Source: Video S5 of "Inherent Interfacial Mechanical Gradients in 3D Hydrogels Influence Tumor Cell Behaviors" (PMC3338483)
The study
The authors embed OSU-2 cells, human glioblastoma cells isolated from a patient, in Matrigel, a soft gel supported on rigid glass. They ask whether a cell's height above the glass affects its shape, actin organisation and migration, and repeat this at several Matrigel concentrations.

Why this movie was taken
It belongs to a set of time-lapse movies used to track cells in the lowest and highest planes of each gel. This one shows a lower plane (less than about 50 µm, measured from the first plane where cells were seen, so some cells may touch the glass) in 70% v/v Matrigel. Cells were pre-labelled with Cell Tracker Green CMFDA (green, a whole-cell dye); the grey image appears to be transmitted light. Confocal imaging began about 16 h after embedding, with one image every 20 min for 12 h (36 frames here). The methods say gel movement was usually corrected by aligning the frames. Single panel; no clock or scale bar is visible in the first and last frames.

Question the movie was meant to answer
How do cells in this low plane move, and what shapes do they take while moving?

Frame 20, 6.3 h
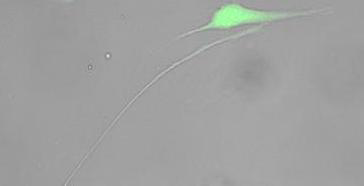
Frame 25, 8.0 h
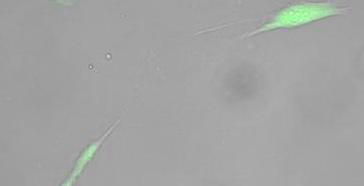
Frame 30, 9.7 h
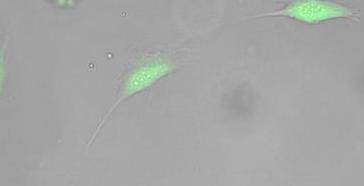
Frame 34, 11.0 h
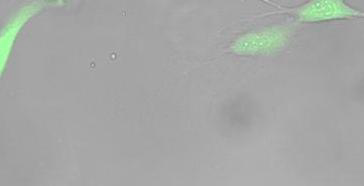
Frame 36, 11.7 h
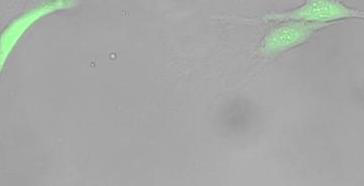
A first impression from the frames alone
A gel particle shifts as the third cell passes and does not spring back. Seen: the particle moves slightly back between 8.0 and 9.0 h. Between about 9.0 and 10.3 h, as the third cell passes alongside, it shifts in the cell's direction of travel. Its spacing from the neighbouring dark particle appears to widen, while a third speck nearer the top edge of the view hardly moves, so whole-frame drift alone does not explain it. It stays displaced to 11.7 h, when the cell is far away. Inference: the cell probably pulls matrix forward behind it and deforms the gel lastingly, or retraction fibres still hold the gel. The particles would then act as accidental traction markers. The shift is small, and the specks may lie at different depths.

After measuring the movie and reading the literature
Passing tumour cell displaces gel debris, no visible rebound
Once, as a brain-tumour cell crawled past a speck of debris in a soft gel, the speck moved about 2 to 3.5 micrometres relative to its neighbours and stayed there for the remaining 80 minutes, which suggests that the cell pulled the gel but does not show that the gel was permanently deformed.

Tumour cells that crawl through a gel must pull on it. This movie has no beads, but a few specks of debris mark the gel beside a route used by several glioblastoma cells. Did one speck move when the third cell passed, and did it stay moved?

It moved, in the one pass available. Between frames 29 and 32 the bright speck shifted right, its dark neighbour about half as far, and a third speck near the top edge least. Bright-dark spacing along x grew 2.8 px in three steps against scatter of 0.2 px; bright-top spacing changed 4.5 px. Drift cannot change spacings, and the best rigid rotation leaves residuals of up to 2 px. A small focus change coincided, but an earlier one that inverted the dark speck hardly altered the spacing. The step falls at and just after the closest approach, 21 to 53 px from the cell's edge. At an inferred 0.77 um per pixel it is 2 to 3.5 um. The backward move reported just before is shared drift.

Several measurements weaken the story. An equally large spacing change occurred in frames 1-4, also with cells nearby, and widely separated specks in two other movies reach 2.3 to 2.7 px. The two specks had drawn together by 1.1 px before the step, so their final distance is only about 1 px above its earlier value. A faint speck far from the bright one moved nearly as much as the dark one.

The shift held for the last four frames, with the cell 145 px away. That is 80 minutes. During the earlier passage the same specks were squeezed together along x and took roughly 1.3 to 3.3 h to recover. The gel can rebound, and the movie ends too soon to say whether it would have done so again. Permanent deformation is therefore unproven: no force release, bead field or longer follow-up exists. That the cell pulled the matrix is an inference; a protrusion touching the speck or a tense fibre would look similar.

None of five other movies repeats the step; specks could be tracked in two. The source paper does not report it. It mentions swelling, corrects for it, and proposes beads for the future; the eight figures opened show no matrix displacement. Bead displacement around migrating cancer cells and plasticity of basement-membrane gel are already published, as is non-recoverable displacement in collagen and fibrin. This is one small, real, uncontrolled example of a known kind.

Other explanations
1. Drift or translational alignment (about 3%): pairwise spacing rejects it; it explains the backward move.
2. Rotation by the aligner (about 3%): rigid fit leaves about 2 px, and B shifts more than D although D is farther from T in y.
3. Focus change with tilted light (about 5%): T's contrast changes at frames 29-30, so some refocus occurred. In linear optics it shifts all specks equally; B-D x changed by about 0.1 px when D inverted at frames 10-11, and the blurred blob's darkness is steady at frames 29-32.
4. B moved by direct contact with protrusions, not as embedded gel (about 25%, overlapping the cell-caused reading): green edge at least 21 px away, but thin protrusions could reach it. Smaller moves of D and P2 favour matrix, weakly.
5. Retraction fibres still under tension (cannot be excluded): faint fibres at x about 160-260 in frames 34-36, not visibly joined to B.
6. Recovery from an earlier shortening (part of the effect, about 30%): B-D distance fell 1.1 px over frames 18-28 before the step.
7. Fourth cell entering from frame 30 (about 5%): at least 56 px away; B and D move away from it and the nearer D moves less.
8. Slow gel swelling (about 10%): reported by the authors and seen as slow shear in S3 and S7, but control pairs need baselines of 180 px or more to reach similar changes.

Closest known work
Nearest, opened: PMC6175826. Beads around migrating MDA-MB-231 cells in basement-membrane/alginate networks move by pulling and pushing; pure reconstituted basement membrane is more plastic than their most plastic network; matrix densifies where protrusions formerly extended. Same: migrating cancer cell, basement-membrane matrix, local displacement. Differs: breast cells, many beads, inhibitors. Left as new here: only one uncontrolled example with a glioblastoma cell in 70% Matrigel near glass.
PMC6472805 (opened): cancer and endothelial cells leave non-recoverable displacement in collagen and fibrin. Differs: fibrillar gels, forces toggled.
PMC3316584 (opened): 3D bead displacements around cancer cells in collagen, zero state by cytochalasin D; elastic analysis.
PMC6964905 (opened): displacement on relaxation of H1299 cells in collagen-Matrigel.
PMC5635002 and PMC6414652 (abstracts only): irreversible collagen remodelling; matrix stretch and recoil.

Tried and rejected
- Gaussian fitting of D was unstable when its contrast inverted; replaced by energy centroids and template correlation.
- The large blurred disc is no fixed reference: it drifts about 38 px down over frames 20-33, unrelated to the step.
- P1, P4 and P5 could not be tracked reliably.
- T at frame 6 was mis-detected and discarded.
- The idea that the step is the largest in the movie was tested and failed: frames 1-4 are larger.
- A search for Matrigel creep with residual displacement found nothing relevant.

